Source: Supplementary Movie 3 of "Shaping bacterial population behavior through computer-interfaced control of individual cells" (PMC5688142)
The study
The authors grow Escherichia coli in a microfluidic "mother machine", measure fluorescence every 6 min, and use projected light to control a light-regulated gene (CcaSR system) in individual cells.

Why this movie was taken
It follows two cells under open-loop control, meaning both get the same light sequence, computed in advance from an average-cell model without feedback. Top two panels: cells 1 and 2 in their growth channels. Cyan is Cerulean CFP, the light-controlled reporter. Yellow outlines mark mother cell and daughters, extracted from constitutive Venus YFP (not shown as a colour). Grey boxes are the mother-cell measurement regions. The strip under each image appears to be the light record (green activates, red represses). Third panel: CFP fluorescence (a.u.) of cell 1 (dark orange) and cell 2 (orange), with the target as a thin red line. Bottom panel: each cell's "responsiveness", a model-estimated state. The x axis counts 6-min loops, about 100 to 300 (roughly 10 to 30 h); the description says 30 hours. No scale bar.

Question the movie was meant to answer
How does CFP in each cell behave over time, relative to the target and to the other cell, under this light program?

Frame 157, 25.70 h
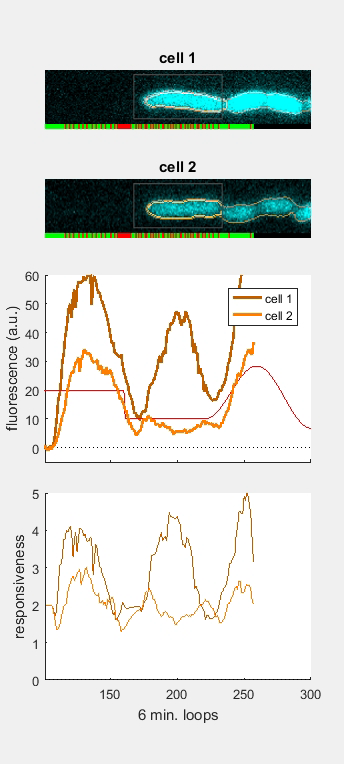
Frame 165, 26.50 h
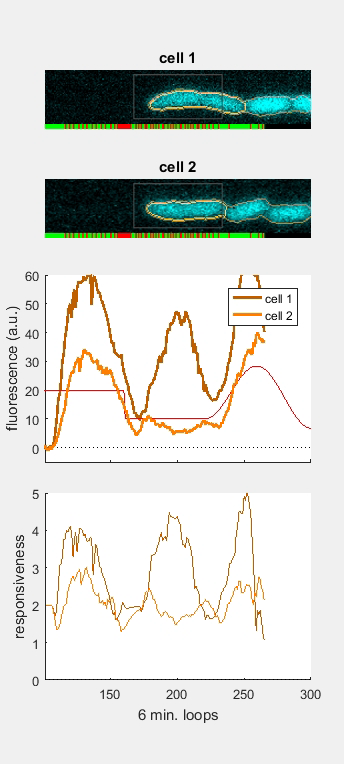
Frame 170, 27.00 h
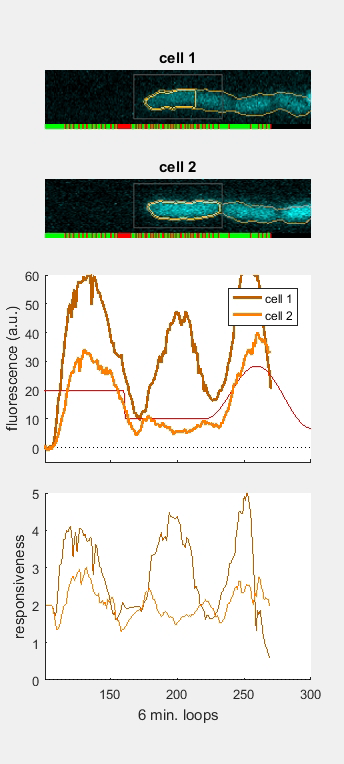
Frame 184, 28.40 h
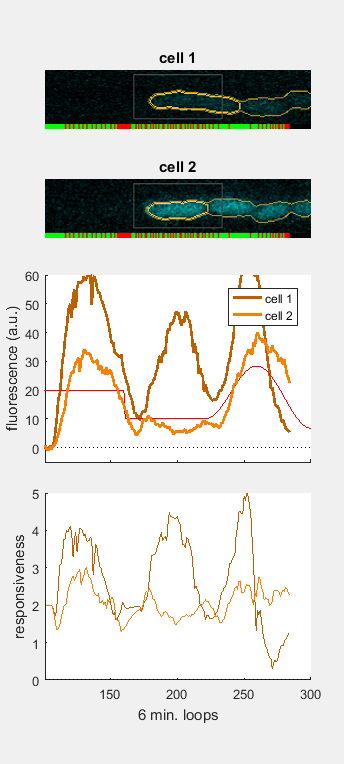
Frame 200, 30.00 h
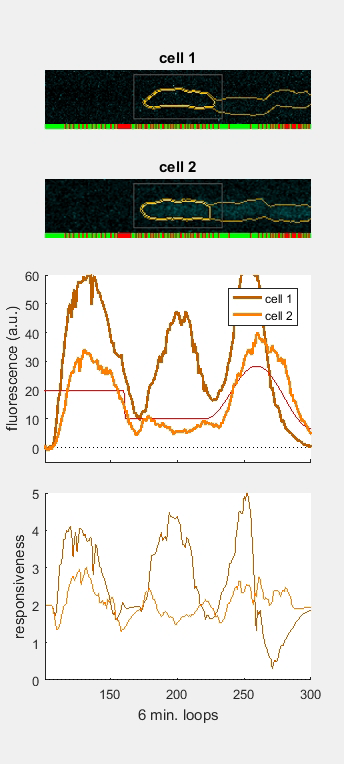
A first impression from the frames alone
After its largest surge, cell 1's branch drops to almost no light-driven synthesis while growth and the Venus outline persist. Seen: the trace falls from above 60 to almost zero by 30.0 h, close to growth dilution. The responsiveness estimate falls from about 5 to 0.3 within about 2 h, starting while light is still mostly green. Cell 2 under the same light stays in the 30s until after 27 h. Visible descendants become dim too. Earlier declines in this mother ended at responsiveness near 1.7 and were followed by recovery, so this one goes further. Venus-based outlines continue and the mother keeps lengthening. Inference: this could be loss or very low copy of a circuit plasmid, a mutation relieving expression load, or an inherited OFF-like state of CcaS/CcaR. Continued Venus and growth argue against general loss of viability or gene expression. The late recovery of responsiveness to about 1.9 comes without a CFP rise and is probably the estimator relaxing.

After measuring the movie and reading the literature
One bacterial branch stops making a light-controlled protein
After its brightest burst, one E. coli mother cell and the daughters it then produced stopped making the light-controlled protein and only diluted it by growing, while a sister cell in the same light kept making it; plasmid loss is the likeliest cause, but the movie ends before anyone could see whether the cell would recover.

What is untested comes first: plasmids were not measured, Venus intensity is not shown, and no long green period follows. The stop in synthesis is seen; its cause and permanence are not. It is one event, in 1 of 2 mothers here and 1 of 6 mothers across three movies.

From loop 265 to 282, cell 1's CFP falls as if none is being made: log decay is 0.100 per loop against elongation of 0.095 +/- 0.010. Synthesis is about zero at 66, 50 and 33% green, while cell 2 makes 2.8, 2.6 and 1.8 units. Among windows at least 45% green, cell 1 is at zero in 3 of 23, all in this collapse, and cell 2 in 0 of 23; cell 1's three hold for three dilution rates. One of the three follows mostly red light and is weak.

The images agree. The mother's total CFP is constant in frames 162-165, and its two products sum to nearly the same through frame 169. The sister born at frame 158/159 gains CFP, and its own daughter is brighter still in frames 166-168. So only cells born from the mother after about frame 158 go dim, not all visible descendants. Light, focus or bleaching would not split adjacent sisters.

Plasmid loss fits best. Running medium has no antibiotics, and the authors give complete, extended loss of responsiveness and CFP as the sign of losing the reporter plasmid. Growth did not rise, which weakly disfavours loss of the sensor plasmid. Random partition and expression-linked loss are published.

Several measurements go against certainty. Bright-relative, dim-mother contrast occurs in 8 episodes in this movie, and 7 did not end in loss. In Movies 2 and 4, 8 of 177 green windows are also near zero; most follow red light, but Movie 2 cell 1 made nothing at 100% green and recovered. The mother's CFP still rose for about three frames after the division. This mother recovered from two earlier declines, one with a brightening sister. I therefore lower plasmid loss to about 50% and give a reversible low state about 33%.

The paper plots this cell in Fig. 3a but discusses only its excursions; Fig. 2 and Supplementary Fig. 3 do not show it. This is a new example of a failure the authors already name. Sustained green light, raw Venus images or plasmid PCR would decide.

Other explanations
1. Reversible low state: few plasmid copies, low CcaS/CcaR, or ordinary slow noise. About 33%. FOR: Movie 2 cell 1 recovered after a zero window in full green; this mother dimmed beside a brightening sister at frames 105-117 and recovered. AGAINST: that trough kept 0.8-1.3 units; here two successive green windows and both products of the next division are at zero.

2. Loss of sensor plasmid pSR43.6. About 10%. FOR: it also stops activation. AGAINST: the paper says it substantially raises growth and lowers YFP. Elongation is not raised (0.095 against 0.107/loop early), but with only 2 clean late cycles and no YFP this is weak.

3. Mutation. About 3%. Hard to silence a multicopy plasmid within a generation; a host mutation is not excluded.

4. Inherited OFF-like CcaS/CcaR state. About 3%. No known feedback in this circuit to hold it (inference).

5. Light programme, focus, bleaching or display artefact. About 1%. Sister and cell 2 stay bright; plot and pixels agree; CFP total is conserved.

Death or arrest is excluded while observed: the mother elongates and divides.

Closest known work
Nearest: PMC5688142 (source, opened). Same cell and plasmids; it names plasmid loss as the cause of complete, extended loss of responsiveness and CFP. Left as new: one lineage in which synthesis reaches zero while the sister of the same division stays ON.

PMC3902917 (opened, passages): ColE1-type plasmid imaged directly, random partition at division. Different plasmid, no light circuit.

PMC3061898 (opened, passages): stronger expression increases segregational loss of ColE1-like plasmids. Bulk chemostat, no single-cell lineages.

PMC5573283 (not opened, search summary): model of ColE1-type plasmid loss. PMC5007438 (not opened, search summary): bulk light-feedback control.

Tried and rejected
Responsiveness as independent evidence: rejected; it is a Kalman estimate, and its late return under mostly red light is uninformative.

Sister contrast as proof of loss: rejected; 8 episodes, 7 without lasting loss.

A single zero window as proof of loss: rejected; 8 of 177 windows in the other movies.

Near-zero CFP at loop 300 as proof: rejected; light is 20-23% green over loops 283-294, and Movie 2 cell 2 (open loop) also falls to about zero and recovers.

Synthesis in loops 241-264: not used, trace clipped or under the legend. Integrated CFP in frames 152-158: not used, 5-52% of mother pixels saturated, so the exact start is uncertain.

Faster growth as a sign of sensor-plasmid loss: not seen, weak test.

Limits: lineage boundaries were set by hand; automatic length detection failed in many bright frames; traces in Movie 2 and 4 have hidden or overlapped parts (85% of columns read for two cells), so their window counts are approximate.

